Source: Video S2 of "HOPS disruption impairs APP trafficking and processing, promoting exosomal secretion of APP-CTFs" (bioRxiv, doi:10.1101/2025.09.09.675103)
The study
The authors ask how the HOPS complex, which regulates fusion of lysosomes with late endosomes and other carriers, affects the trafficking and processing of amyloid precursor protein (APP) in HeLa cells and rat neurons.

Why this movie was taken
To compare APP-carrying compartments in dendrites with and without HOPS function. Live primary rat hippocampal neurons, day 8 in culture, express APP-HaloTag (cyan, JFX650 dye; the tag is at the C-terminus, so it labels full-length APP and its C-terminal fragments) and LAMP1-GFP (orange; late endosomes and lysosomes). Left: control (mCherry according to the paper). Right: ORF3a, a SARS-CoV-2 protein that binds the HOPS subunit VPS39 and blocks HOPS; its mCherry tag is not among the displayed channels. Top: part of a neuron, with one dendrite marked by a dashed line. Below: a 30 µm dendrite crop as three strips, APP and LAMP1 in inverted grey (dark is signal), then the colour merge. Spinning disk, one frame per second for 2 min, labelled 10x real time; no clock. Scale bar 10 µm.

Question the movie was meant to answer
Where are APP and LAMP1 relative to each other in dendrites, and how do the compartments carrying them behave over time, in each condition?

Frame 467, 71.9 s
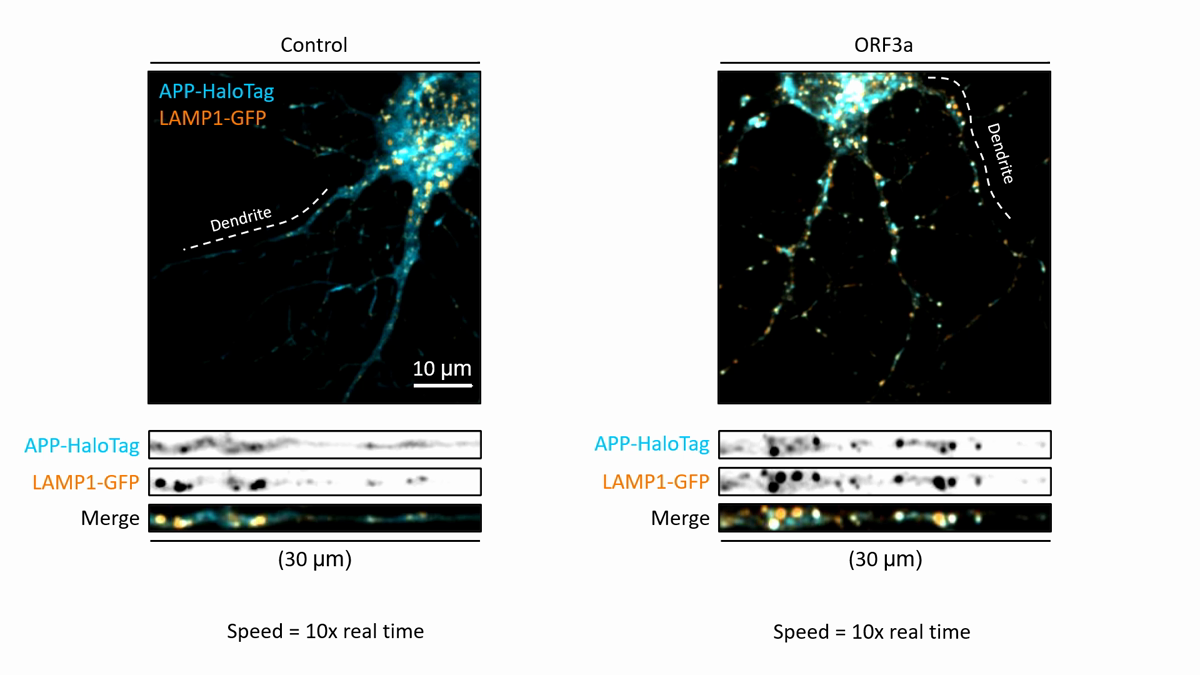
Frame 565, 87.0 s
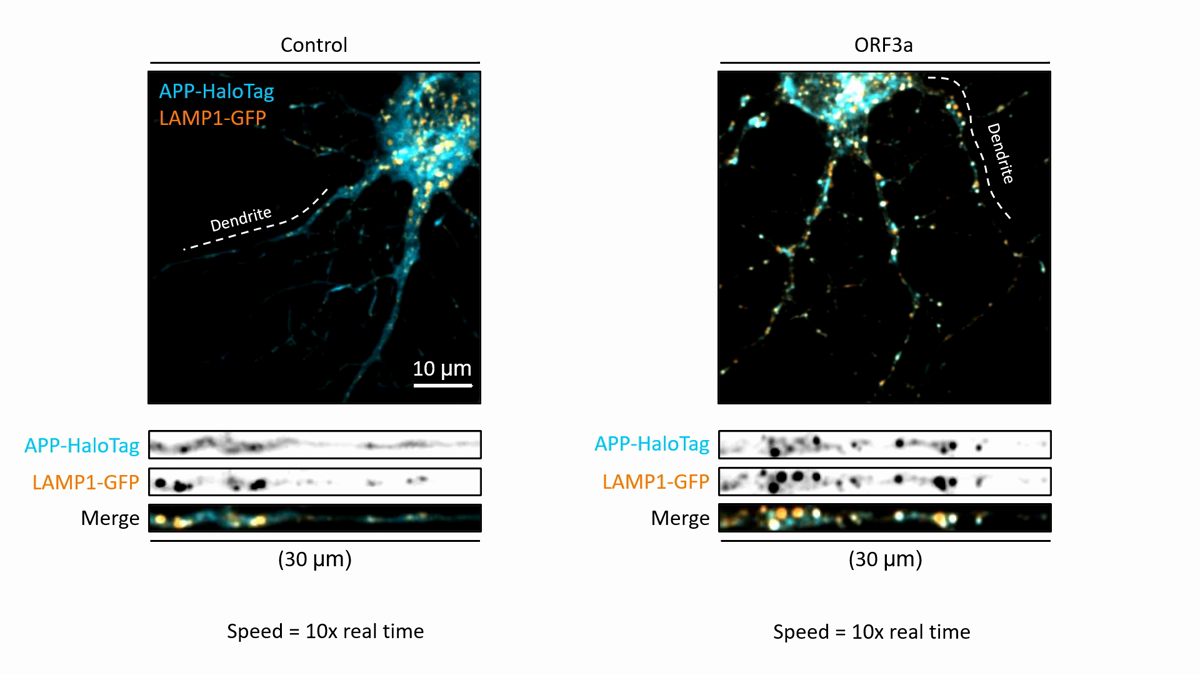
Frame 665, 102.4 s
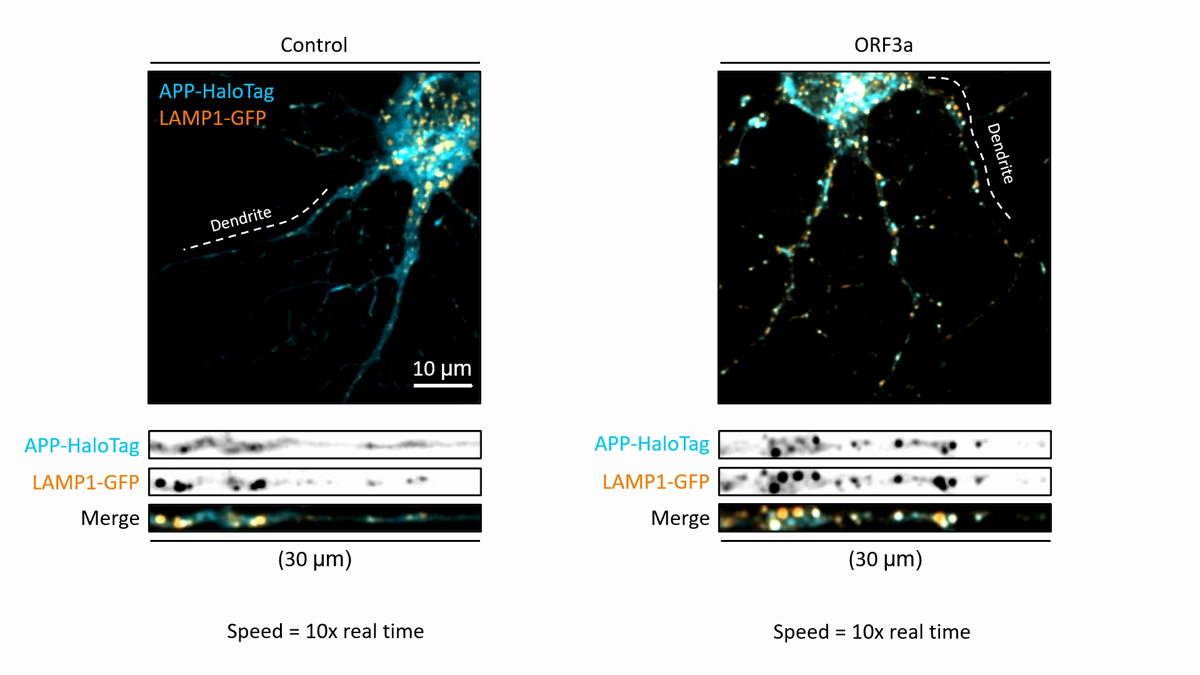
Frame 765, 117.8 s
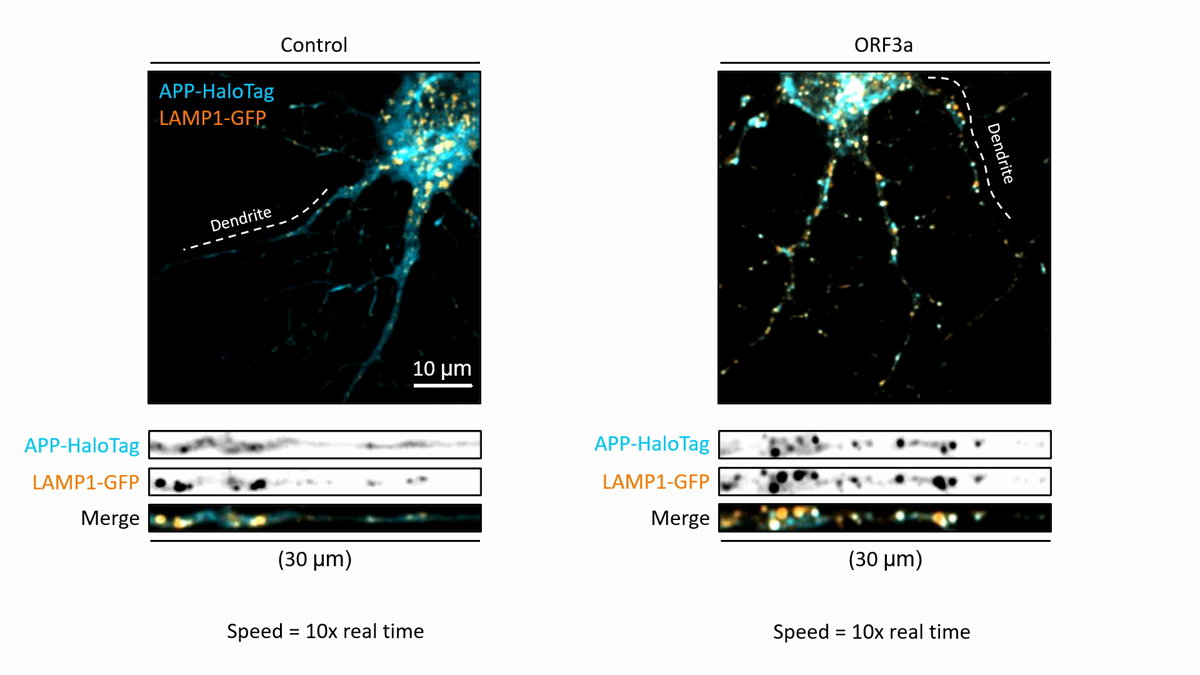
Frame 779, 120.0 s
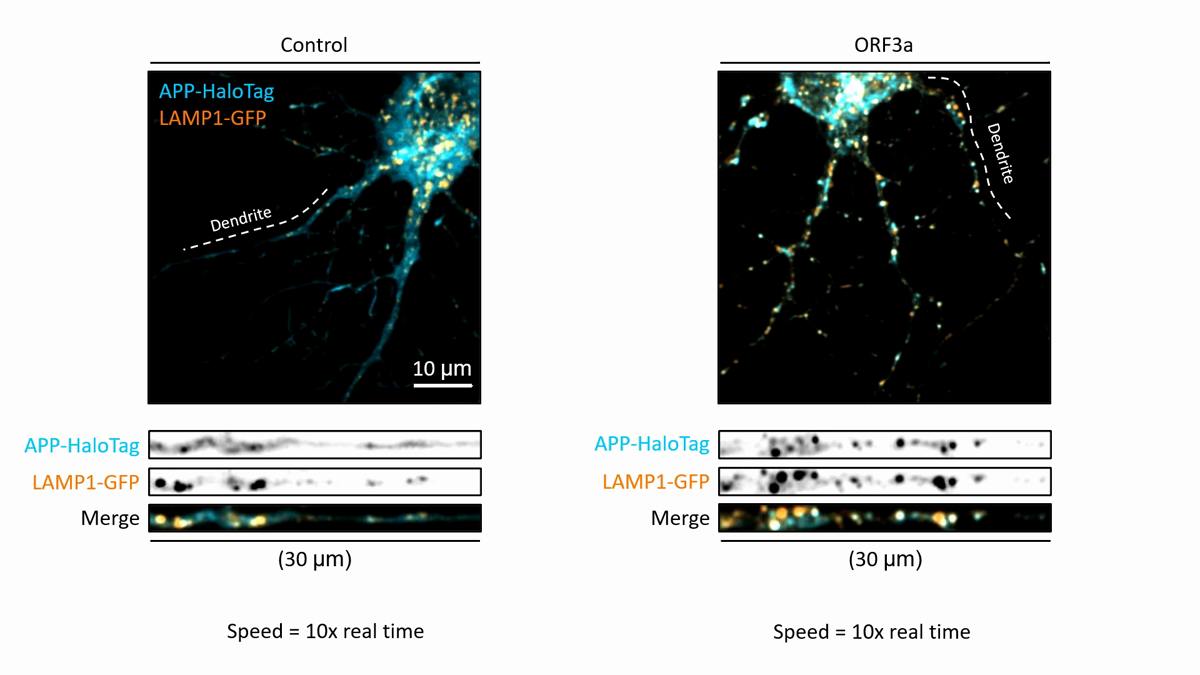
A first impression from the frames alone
Arrest under ORF3a is selective: large APP/LAMP1 compartments stay parked while small carriers pass them. Seen: over about 2 min of recording the large APP-holding LAMP1 compartments keep the same layout. In the same neuron, an APP-rich, LAMP1-poor carrier travels nearly 20 µm (about 66-85 s) and a small APP-poor LAMP1 organelle travels about 9 µm (about 106-111 s), past stationary puncta. Known: HOPS is a tethering and fusion complex, so blocking it does not by itself predict loss of movement. Inference: parking is specific to these organelles (size, tethering, Rab7/Arl8b or motor imbalance) rather than a general failure of microtubules or motors. Each condition shows only one neuron.

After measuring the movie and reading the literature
Most endosomes park, a few carriers still run
In two nerve cells making the viral protein ORF3a, nearly all bright lysosome-like compartments stayed put while a few carriers still travelled past, but dim ones were also more parked than in two control cells and measured size did not predict parking, so selective arrest of large organelles is not shown.

Blocking the HOPS fusion machinery with ORF3a fills dendritic late endosomes with APP and stops many of them. Is the arrest selective for large ones? First, what could not be tested: one ORF3a and one control neuron per movie, two movies, display-scaled compressed images, no Rab7, Arl8b or motor marker, no mutant or knockdown motility data. And what came out against the idea: measured diameter does not predict parking, and in one movie the brightness dependence is no steeper than control.

The observation itself is real. The panels play in turn, so the reader's times are file time and real intervals are about 2.2 times longer. In the ORF3a panel of Video S2 bright LAMP1 compartments hold position for two minutes without drift. An APP-rich, LAMP1-poor carrier covers about 31 µm at 0.59 µm/s past parked puncta, and a LAMP1 organelle about 10 µm in about 9 s. Microtubules and motors are therefore usable at least there, although the long run lies in a neurite not identified as dendrite or axon.

In 2 of 2 ORF3a neurons the brighter half of LAMP1 spots is mostly parked (294/309 and 92/106), against 79/142 and 42/118 in 2 of 2 controls. The dimmer half is also more parked: 235/315 and 50/113 against 43/145 and 28/118. These pool three snapshots, so objects recur. Bright-minus-dim stationarity is 0.39 against 0.38 in S2, where ORF3a is near its ceiling, and 0.61 against 0.14 in S3. Injected static spots scored as parked and injected movers did not. Diameter showed no steady trend, and larger area within a brightness bin went with less parking. APP content gave no consistent order. Transient spots fell from 27-34% to 5-14%, and fewer runs were counted in both channels.

I conclude: seen, a broad but incomplete loss of movement, nearly complete for bright organelles, with a few carriers still running. Not shown: that the arrest is specific to large organelles. Untested: the cause. In non-neuronal cells ORF3a, via Vps39, holds Rab7 active and slows Rab7 endosomes but not Arl8b endosomes, the nearest known result; what remains new is the neuronal setting with residual carriers.

The source paper calls the compartments 'mostly stationary'. Its kymographs plot occasional movers, faintly in Fig. 6H and plainly in Fig. S3E, without comment or count in the passages I read.

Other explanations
1. Arrest specific to an organelle class such as Rab7-positive, Arl8b-poor endosomes (~20%). For: some carriers run normally; S3 gradient 0.61 against 0.14; known in other cells. Against: S2 gradient equals control, though ceiling-limited; dim spots park too; no marker. 2. Size, crowding or drag (~5%). For: the largest-looking objects are parked. Against: diameter does not predict parking, larger area within brightness bins goes with less parking, carriers pass, and swollen lysosomes keep active transport in BS-C-1 cells. 3. Ordinary dependence on brightness, plus cell-to-cell differences in health or expression (~15%). For: S2 control shows the same bright-minus-dim step (0.38); only two cells per condition. Against: overall stationarity 0.84 and 0.66 against 0.42 and 0.29. 4. Artefact from frozen panels, drift or detection: largely excluded. Open for the 31 um run: the neurite could be an axon or another cell's; no axon marker is displayed.

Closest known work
PMC10918171 (opened) is nearest: ORF3a, via Vps39, hyperactivates Rab7; Rab7 endosomes lose mobile fraction and speed, Arl8b endosomes are modestly, not significantly, faster. Same: ORF3a lowers late-endosome motility unevenly. Differs: non-neuronal, perinuclear, no APP. Left as new: residual carrier runs, and parking of dim as well as bright LAMP1 spots, in two ORF3a neurons. PMC3908945 (opened): larger lysosomes diffuse less, active transport unchanged; no ORF3a. PMC10035078 (opened): dynein inhibition lowers late-endosome motility in dendrites; no HOPS. PMC6176938 and PMC4432227: search openings only.

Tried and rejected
Size selectivity: rejected as shown, since diameter gives no steady trend and larger area within brightness bins goes with less parking. My earlier wording, that the brightness dependence is steeper under ORF3a in both movies, is withdrawn: S2 steps are 0.39 and 0.38. Small carriers untouched: rejected. APP content as determinant: no consistent trend. Frozen frames, drift, missed dim spots, chance overlap, crowding and saturation: checked, do not explain the overall shift. Absolute brightness or size across cells: not usable, display scaling unknown.

